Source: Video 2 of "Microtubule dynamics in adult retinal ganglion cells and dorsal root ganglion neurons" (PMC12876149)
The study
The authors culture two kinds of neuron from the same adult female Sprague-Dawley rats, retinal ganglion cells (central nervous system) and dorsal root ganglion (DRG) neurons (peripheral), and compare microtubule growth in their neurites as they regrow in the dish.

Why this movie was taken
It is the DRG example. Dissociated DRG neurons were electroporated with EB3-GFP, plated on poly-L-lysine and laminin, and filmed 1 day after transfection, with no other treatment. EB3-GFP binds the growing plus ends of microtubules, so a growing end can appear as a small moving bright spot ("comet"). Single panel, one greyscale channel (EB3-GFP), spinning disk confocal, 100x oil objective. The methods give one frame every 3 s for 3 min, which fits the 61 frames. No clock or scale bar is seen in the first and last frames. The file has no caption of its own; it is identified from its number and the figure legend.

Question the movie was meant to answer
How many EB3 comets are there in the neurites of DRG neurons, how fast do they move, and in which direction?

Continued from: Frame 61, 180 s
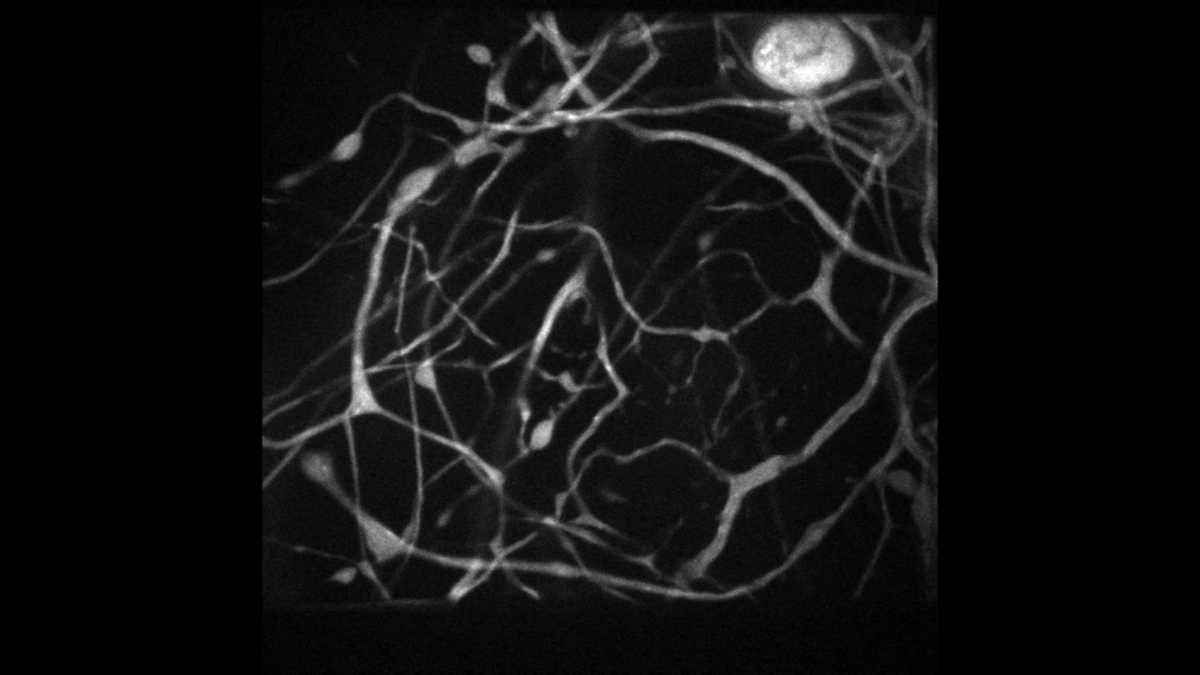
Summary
Adult DRG neurons regrowing in culture support their neurites with microtubules whose plus ends switch between growth and shrinkage. EB3 binds the fresh lattice at growing ends and leaves as it matures. Here, EB3 comets travel through thick and thin neurites alike, inside a network whose main shafts neither advance nor retract over 180 s.

Within most neurites the comets run one way. Along the arched neurite they run toward its junction with the neurite that meets it, and in that neurite they run away from the junction (clear at 39-60 and 75-102 s). In the thin neurite below the swellings, successive comets run toward the swellings. In the large spindle-shaped swelling, comets follow the margin toward the shaft or cross obliquely and stop at the wall (3-45, 96-105 and 135-171 s). The shaft carries growth on toward the large triangular branch point. The thick central process carries comets in both directions. Unbound EB3-GFP, dense bundles and overlaps add a steady background, so a fixed bright stretch is not a comet.

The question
The movie answers it largely, except for absolute units and cell-body polarity. Followed along 15 neurites, about 120 comet segments persist for at least 15 s (typically 20-35 s), against about 16 when the frame order is scrambled, so roughly 100 are real. This is approximate: one comet may be split, and thick shafts hide others. In 11 of the 15 neurites every segment runs one way, and overall 117 of 122 share their neurite's main direction. Speed varies about 2.5-fold between neurites: slowest in the arched one, fastest in the thin neurite below the swellings and in the branch leaving the triangular branch point. A typical comet would need nearly three minutes to travel the length of the oval body. No scale bar is seen, so µm/s cannot be given. Outward growth is likely, because cultured DRG axons are plus-end-out [PMC11850000], but few neurites can be traced to a cell body.

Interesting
1. Some neurites may be beading. The central spindle-shaped swelling shortens by about a quarter and widens by about 15% over the movie; the leftmost one changes less, while the neurite beside it thins. This could mean membrane-tension pearling, early degeneration or light stress. Fairly sure of the shape change, unsure of the cause. Test with a membrane dye, a calcium reporter and reduced light dose.

2. The thick central process carries comets toward both ends, for example toward the arched neurite at 48-60 and 81-111 s and the other way at 117-162 s. It may hold mixed-polarity microtubules, or two neurites lying together. Moderately sure. Test with a sparse membrane label and z-stacks.

3. Fine branches hanging from the small branch point carry bright beads that move toward their tips, including one at about 102 s. These are probably comets, so dynamic microtubules enter the thinnest processes; the branches also shift slightly, and one gains a hooked end. Actin-driven motility could explain the shape change. Moderately sure. Image with an actin marker, with and without latrunculin.

4. The bright oval body contains darker patches. It may be a nucleus with excluded nucleoli, implying nuclear EB3-GFP or cleaved GFP, or a small rounded cell. Low confidence. Test with a DNA stain, neuronal and glial markers, and a blot for free GFP.

